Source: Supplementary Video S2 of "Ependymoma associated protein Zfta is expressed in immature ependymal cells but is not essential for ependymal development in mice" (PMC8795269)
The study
The authors examine where and when Zfta is expressed, what controls its expression, and whether mice carrying a lacZ knock-in allele (Zfta tm1, part of exon 3 and all of exons 4 and 5 replaced) differ from controls in their multiciliated ependymal (E1) cells, which line the brain ventricles.

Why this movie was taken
It is the Zfta tm1/tm1 half of a pair; Video S1 is the control. A freshly isolated wholemount of the lateral wall of the lateral ventricle (mice at P31–35) was stained live with FITC-labelled anti-CD24 antibody, which marks the motile cilia of E1 cells, and viewed en face through a water immersion objective at room temperature. Single greyscale fluorescence panel; brighter means more CD24 label. Recorded at 100 frames per second with 10 ms exposure and shown in 1/10 slow motion. No clock or scale bar is visible in the frames supplied. Genotype is assigned from the file number and supplementary legend, not from a label in the frames.

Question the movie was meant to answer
How do the motile cilia of E1 cells move in Zfta tm1/tm1 mice, and how often do they beat, compared with controls?

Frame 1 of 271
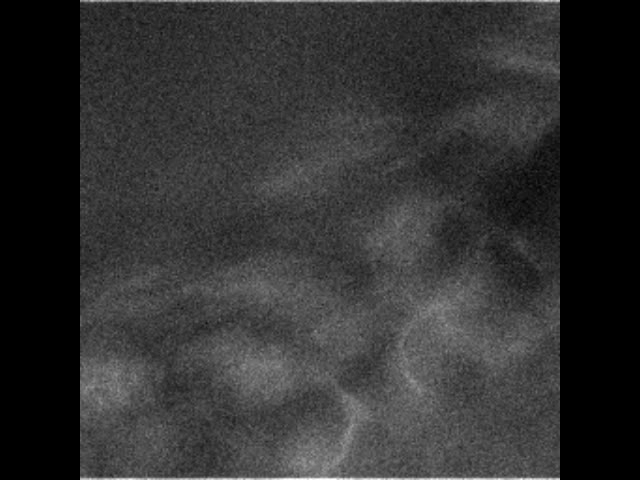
E1 ependymal cells line the ventricle as a single epithelial sheet, and each one carries a tuft of motile cilia on its apical surface, projecting into the cerebrospinal fluid. In each cilium, dynein motors slide the microtubule doublets of a 9+2 axoneme against each other, and the restrained sliding becomes bending. In healthy ependyma, basal bodies share an orientation within and between cells, so the tufts beat in a common direction and move fluid along the wall. Here both Zfta copies carry the lacZ allele, so the movie asks whether cilia built without normal Zfta still beat, in what pattern and how fast. Any defect would probably be indirect, through the genes that build or power cilia.

The mutant cells have made CD24-bearing cilia: antibody on the ciliary membrane picks out separate hazy patches, probably tufts on neighbouring cells. Two sharper curved strands are harder to name. The larger one forks, which a single cilium does not do, so it is more likely a cell process lying on the surface or a labelled cell border; the smaller arc could be the same or a cilium in focus. The haze may be cilia above or below focus, or cilia sweeping during the 10 ms exposure. One frame cannot establish beating, direction or frequency, and any difference from controls needs Video S1.

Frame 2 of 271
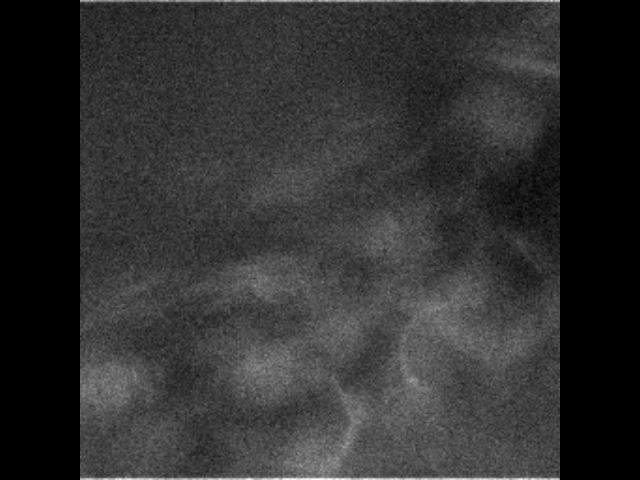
The ciliary tufts are probably beating: within one frame, nominally 10 ms of real time, the CD24 label shifts within several tufts. In one mid-field tuft, a broad band of label gathers into a more compact patch, and the tuft nearest the dark, label-poor area also changes outline. Because other tufts and the two curved strands stay almost in place, drift of the whole tissue does not explain this. Dynein-driven bending is the likeliest cause, since it can sweep a cilium's membrane sideways or in and out of focus this quickly, although fluid pushed by neighbouring cilia could also move a passive one.

The curved strands hold their course, as stationary processes or cell borders would. Cilia near a turning point of their stroke could look the same for one frame: at roughly 10 beats per second, close to the 11.4 per second reported for mouse lateral ventricle slices (PMC2791093), 10 ms would cover only a tenth of a cycle. Repeated return to the same position is needed to show rhythm and frequency.

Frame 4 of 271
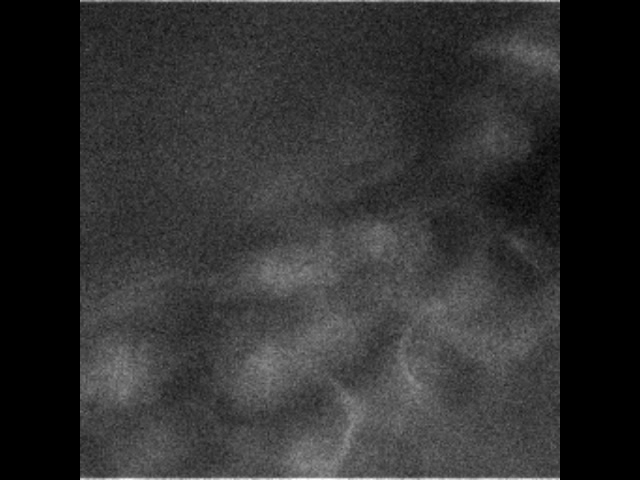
The tufts keep moving the same way over two more frames, nominally 20 ms, which strengthens the case that the mutant cilia are beating. In the mid-field tuft, the trailing band of CD24 label fades as the patch shifts steadily toward its neighbour, and that neighbour shifts slightly the opposite way. The tuft beside the label-poor area also shifts step by step while its label weakens, probably as some cilia swing out of focus. Such opposed movements argue against tissue drift and fit dynein-driven bending with tufts at different phases of the stroke, although too little of a cycle is visible to distinguish that from different beat directions.

The two curved strands do not take part. The smaller one loses a bright spot and looks smoother, but its line stays where it was, so its label has changed in brightness, perhaps as hazy cilia pass over it, rather than a bend travelling along it. The larger, forked one barely changes. No tuft has clearly reversed, so the beat period remains unmeasured.

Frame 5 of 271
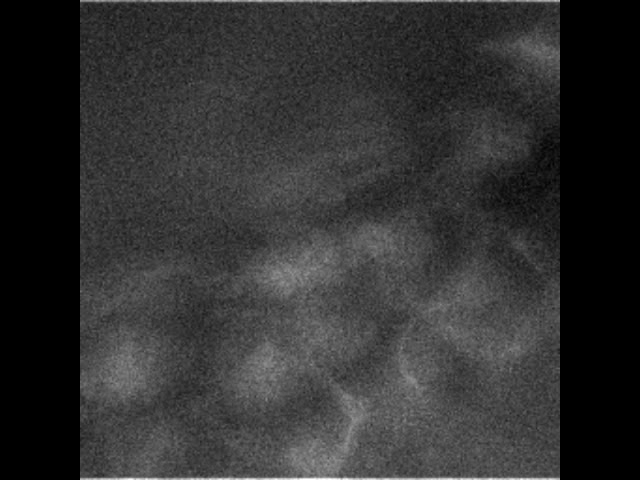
The mid-field tufts reshape again within one frame, nominally 10 ms, consistent with axonemes still bending partway through a stroke. The left tuft's CD24 label turns from a band lying along the sheet into one slanting toward its neighbour, while its brightest end stays almost in place. Probably some cilia swing across as others, or the parts nearer their anchored bases, move less. The neighbouring tuft's compact label spreads and dims, as expected if its cilia fan out or leave focus. The tuft beside the label-poor area also becomes more diffuse, so dimming here need not mean fewer cilia.

The larger strand keeps its bend and fork in the same place. A bright spot reappears on the smaller strand without its line moving, again a change in local brightness rather than bending. No tuft has clearly completed a cycle, so frequency and any effect of the Zfta allele remain open.

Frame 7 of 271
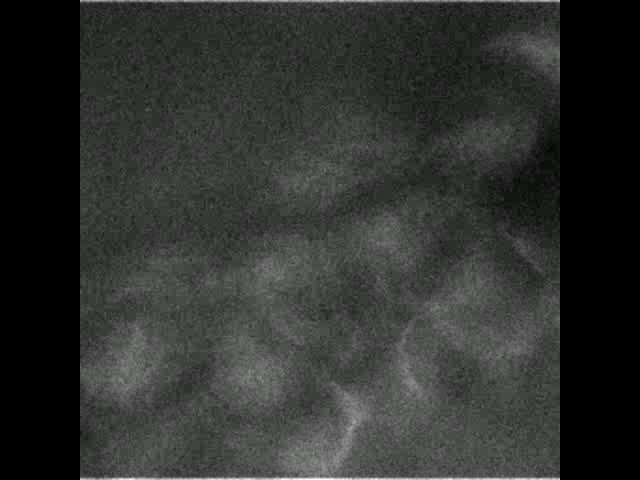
The mid-field cilia carry on through their stroke, and the two neighbouring tufts first seem to merge and then separate. The left tuft's slanting CD24 band stretches until it meets its neighbour's label after one frame, then fades by the next to a dimmer patch near its original bright end. That fits cilia sweeping across and then leaving focus while others, or segments nearer the anchored bases, stay in view. The neighbour's spread label becomes compact again, and the tuft beside the label-poor area regains a clearer outline. These may be the first signs of cilia swinging back, although they could also be new positions in the same stroke.

More of the small strand's thin arc shows while its line and bright segment stay in place, so its visibility has changed, not its shape. The large strand still holds its bend. No tuft has repeated a full cycle, so frequency is still unmeasured.

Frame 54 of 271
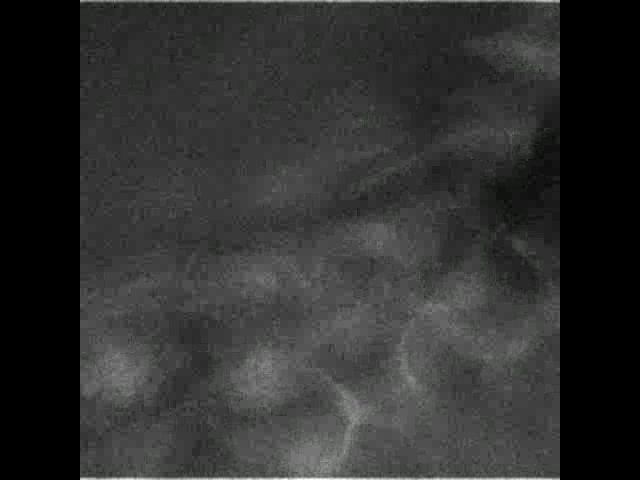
The mutant cilia are beating rhythmically: the tufts now return to an earlier arrangement, the evidence missing so far. The upper mid-field tuft fans its CD24 label to one side, gathers it, sweeps it to the other side and swings back in about six frames. The tuft below it spreads and recompacts, while the tufts beside the label-poor area and at the opposite edge also return near their starting positions. If each frame is 10 ms, one beat takes about 60 ms, faster than my earlier 10 Hz guess. The opening cycle alone took about eight frames, in every tuft at once and in the control movie too, so that stretch belongs to the recording's timing and not to the cilia. After it, the tuft at the opposite edge beats at about 16 Hz and the one beside the label-poor area at about 18 Hz. Such regular beating implies working dynein-driven axonemes in each cell, though not one shared rhythm; which half is the power stroke is still unknown.

The two curved strands keep the same course through this cycle and about half a second after the previous view, so a pause in beating is unlikely; they look like fixed structures on the surface. The tissue itself has stayed in place. Whether the Zfta allele alters the beat still needs comparison with controls.

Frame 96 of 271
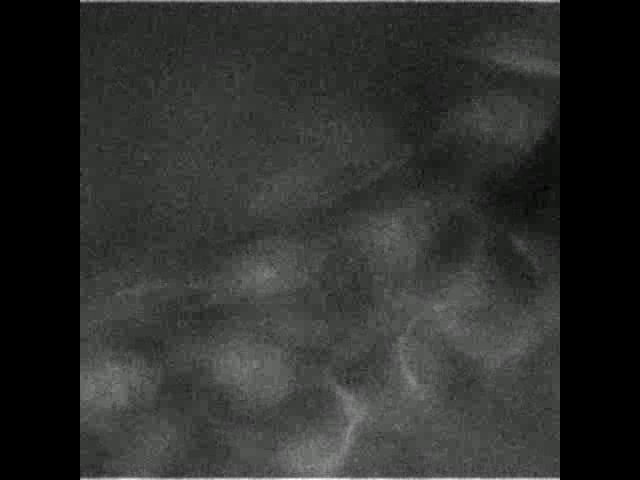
The mutant E1 cells are keeping their beat going without visible slowing, so ATP supply and dynein activity appear to have held up over another 0.4 s. The tufts again return close to their starting arrangement in about six frames, but over this interval they do not keep one rate: the tuft at the edge beats at about 16 Hz and the upper mid-field tuft at about 17.6 Hz, so the two slip by more than half a cycle. Each cell seems to set its own pace, rather than all being locked together through the fluid.

Within this beat, the upper mid-field tuft gathers and shifts to one side over about 20 ms, swings back, spreads into a dim band and gathers again. As it spreads, the tuft below stretches, about 10 ms behind it. Both move back and forth along roughly the same axis, which suggests that neighbouring cells share a beat axis. Their stroke directions remain unproven, because cilia also leave focus.

The two curved strands hold their positions and bends, as surface processes or cell borders would. They need not be cilia at all, so they say nothing about Zfta loss.

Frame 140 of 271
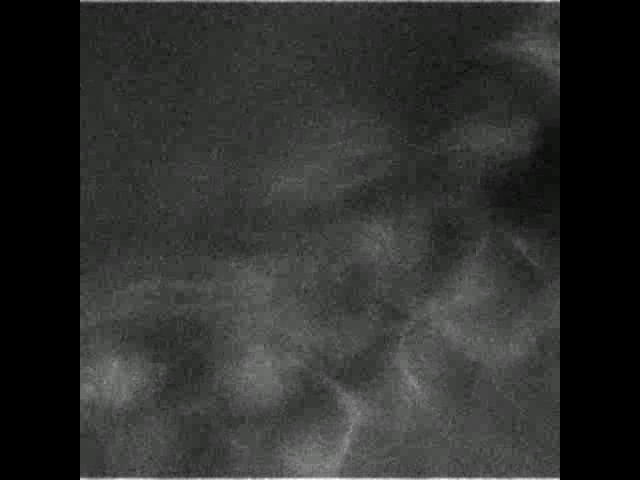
The E1 cilia are still beating at essentially the same rates after another 0.44 s, so the motor machinery shows no sign of tiring. The tufts again come close to their starting arrangement in about six frames. Behind that likeness the edge tuft stays near 16.3 Hz and the upper mid-field tuft near 17.7 Hz, so they slip past each other by a further 0.7 of a cycle: their phase relation keeps changing and is not a fixed offset.

The upper mid-field tuft's spread CD24 label gathers and reaches obliquely away from the tuft below over about 30–40 ms, then loses that compact shape within about 20 ms. In motile cilia generally, the effective stroke is faster than the recovery stroke, but over the whole interval this tuft's cilia spend about equal time travelling each way, so one beat sampled every 10 ms does not identify the effective stroke. The tuft below stretches and recompacts almost together with it here, less than one frame apart.

The two curved strands keep their bends and positions, and the epithelium has not drifted. Any effect of the Zfta allele still depends on the control.

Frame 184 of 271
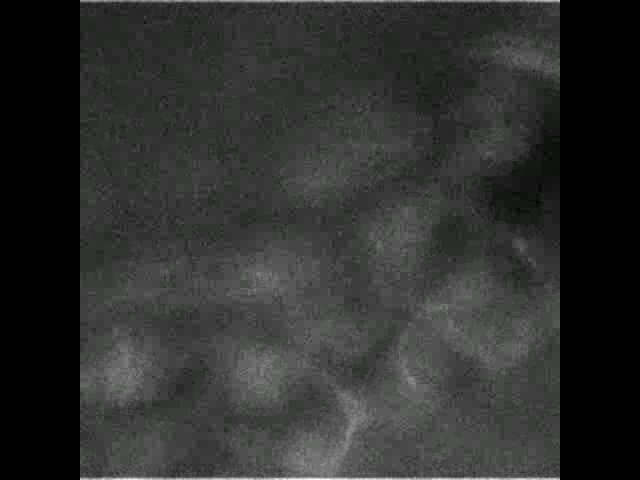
The E1 cilia are still beating steadily 0.44 s later. The tufts again come close to their starting arrangement in about six frames, so dynein activity and its ATP supply are holding up, with the edge tuft still near 16.3 Hz and the upper mid-field tuft near 17.6 Hz. The upper mid-field tuft gathers its CD24 label and reaches obliquely over about 30 ms, then fades into a low, broad band in roughly 20 ms. Its to-and-fro movements take about equal time and reach similar speed over the interval, so I would not name an effective stroke.

The tuft below and the one at the edge beside it stretch together, then recompact within about 10 ms, as if those neighbours were nearly in phase. The upper mid-field tuft, which moved almost with the tuft below 0.44 s ago, is now close to half a cycle away from it. Neighbours therefore fall in and out of step, as independent beaters of slightly different rate would.

The smaller strand's arc shows more of its length and then less within this beat, but its line does not move, so it is brightening and dimming, probably with label passing over it or focus, rather than flexing. The larger strand still keeps its bend.

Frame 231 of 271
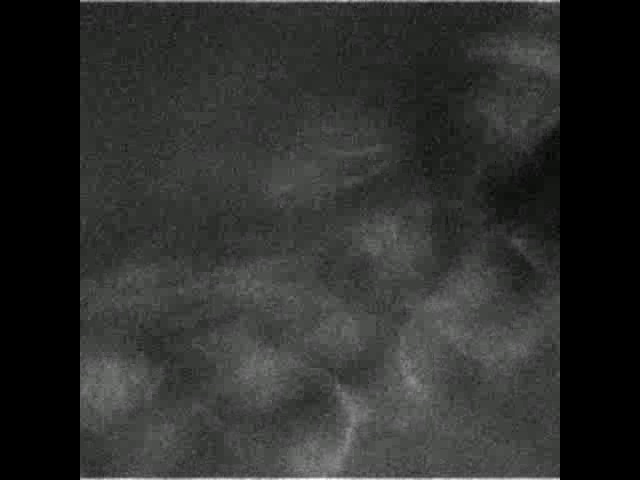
The E1 cilia keep beating without visible fatigue 0.47 s later: most tufts come back close to their starting shapes in about six frames. The edge tuft is still near 16 Hz and the upper mid-field tuft near 17.8 Hz, so they have slipped by another 0.7 of a cycle. The upper mid-field tuft again gathers its CD24 label, reaches obliquely over about 30 ms and fades into a broad band over the next 20–30 ms. The tuft below and its neighbour at the edge again change shape nearly together.

Fine, nearly parallel streaks now appear in the tuft nearer the top, probably single cilia or small bundles. Their alignment suggests that cilia within that tuft bend along a shared axis, and their sharpness that they are moving slowly, perhaps at a turning point.

The smaller strand again shows a long arc early in the cycle and a shorter segment later, always along the same line, so its visibility changes with the passing haze while the strand itself stays put. The larger strand still holds its bend. The comparison with controls remains open.

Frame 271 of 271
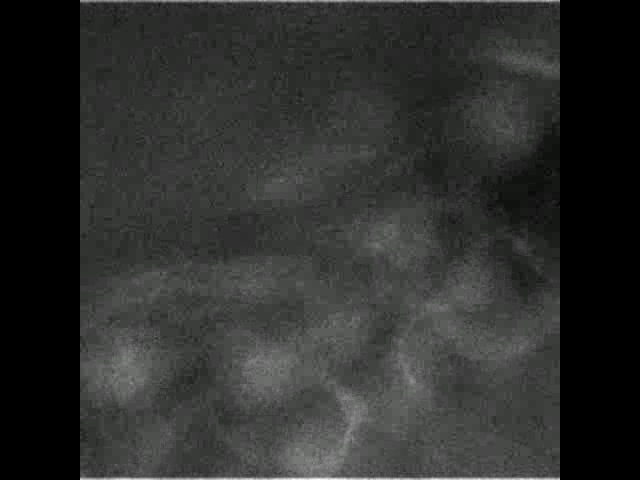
The E1 cilia are still beating at the end of the recording, about 2.7 s in. The tufts again come close to their starting shapes in five to six frames. Followed over the whole recording, each tuft holds its own rate, about 16.2 Hz at the edge, 17.7 Hz in the upper mid-field tuft and 17.9 Hz beside the label-poor area, and none slows. By now the upper mid-field tuft has gained more than three beats on the edge tuft. The upper mid-field tuft gathers its CD24 label over about 20 ms, stays compact and oblique for about 10 ms, then spreads into a band within 20 ms, so the effective stroke stays unidentified.

The smaller strand's arc is most visible while that tuft is compact, then fades in part, but the match is a coincidence of this beat: across the recording its brightness does not keep step with that tuft, and its line does not move. The larger strand still holds its bend.

If the genotype is as assigned, intact Zfta is not required for these cilia to form or beat rhythmically. Subtler changes in frequency, stroke shape or fluid flow need the control and more animals.

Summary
E1 ependymal cells line the ventricle and carry tufts of motile cilia. In each cilium, dynein-driven sliding of axonemal microtubules becomes bending, which in healthy ependyma moves cerebrospinal fluid. Here, CD24-labelled tufts on cells assigned as Zfta tm1/tm1 were already shifting in the first frames and beat throughout the 2.7 s recording. In the kymograph, one tuft at the edge keeps a steady band of label, probably the part nearest its anchored bases, while label reaches out from it about 43 times, one pulse every 61–62 ms or 16.2 Hz. No pulse is missed and both halves of the recording give the same rate, so ATP supply and dynein activity evidently held up. The other tufts do not share that rate. The field is a mosaic of patches about the size of tufts, mostly between 15.4 and 17.9 Hz, and the upper mid-field tuft, at 17.7 Hz, gains more than three beats on the edge tuft. Two curved strands stay fixed, and the larger one forks. The epithelium did not drift. The first cycle takes about eight frames instead of six in this movie and in the control, so it reflects recording timing and was left out of these rates.

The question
The mutant cilia move: tufts sweep, gather and spread repeatedly, at a median of about 16.6 Hz at room temperature, dependent on the stated 100 frames per second. If the genotype is as assigned, intact Zfta is not needed for E1 cilia to form or beat rhythmically. Measured the same way, the control field (Video S1) has a median of about 16.0 Hz and a range of about 14.0–17.4 Hz. The two fields overlap and the mutant is not slower. One field each cannot exclude a small difference; more animals are needed. Both are faster than the 11.4 Hz baseline reported in mouse lateral ventricle slices (PMC2791093). In the companion bead movies, beads leave the release site in a shared, curved stream toward the ventral side in both genotypes, so directional flow also persists; without a scale or clock I give no speeds. The effective-stroke direction and waveform remain unresolved, since cilia leave focus and each beat spans only six frames.

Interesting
1. Neighbouring tufts beat at different, steady rates and fall in and out of step, and some tufts wax and wane as if two groups of cilia with slightly different rates overlap. The control field shows a similar mosaic, and beat frequency also varies across the field in wild-type ventricle (preprint, PMC11870595). I am confident that the most separated rates are not locked; weak coupling between closer ones is possible. Longer recordings in raised-viscosity medium would test coupling.

2. The larger strand forks and neither strand moves at the beat rate; only brightness along them flickers. They are probably cell processes or labelled cell borders rather than immotile cilia. Supraependymal axons do run over the rat lateral ventricle wall (PMC4623158). I am confident that they are still, not of their identity. Axonemal and neuronal co-staining with focal series would distinguish these.

3. The tufts move back and forth along similar axes, within about 35 degrees of each other, with parallel streaks in one tuft near frame 231. This hints that planar alignment of basal bodies survives in the mutant. I am moderately sure, because an axis does not give the stroke direction and focus affects apparent shape. Basal body and basal foot staining would test it.

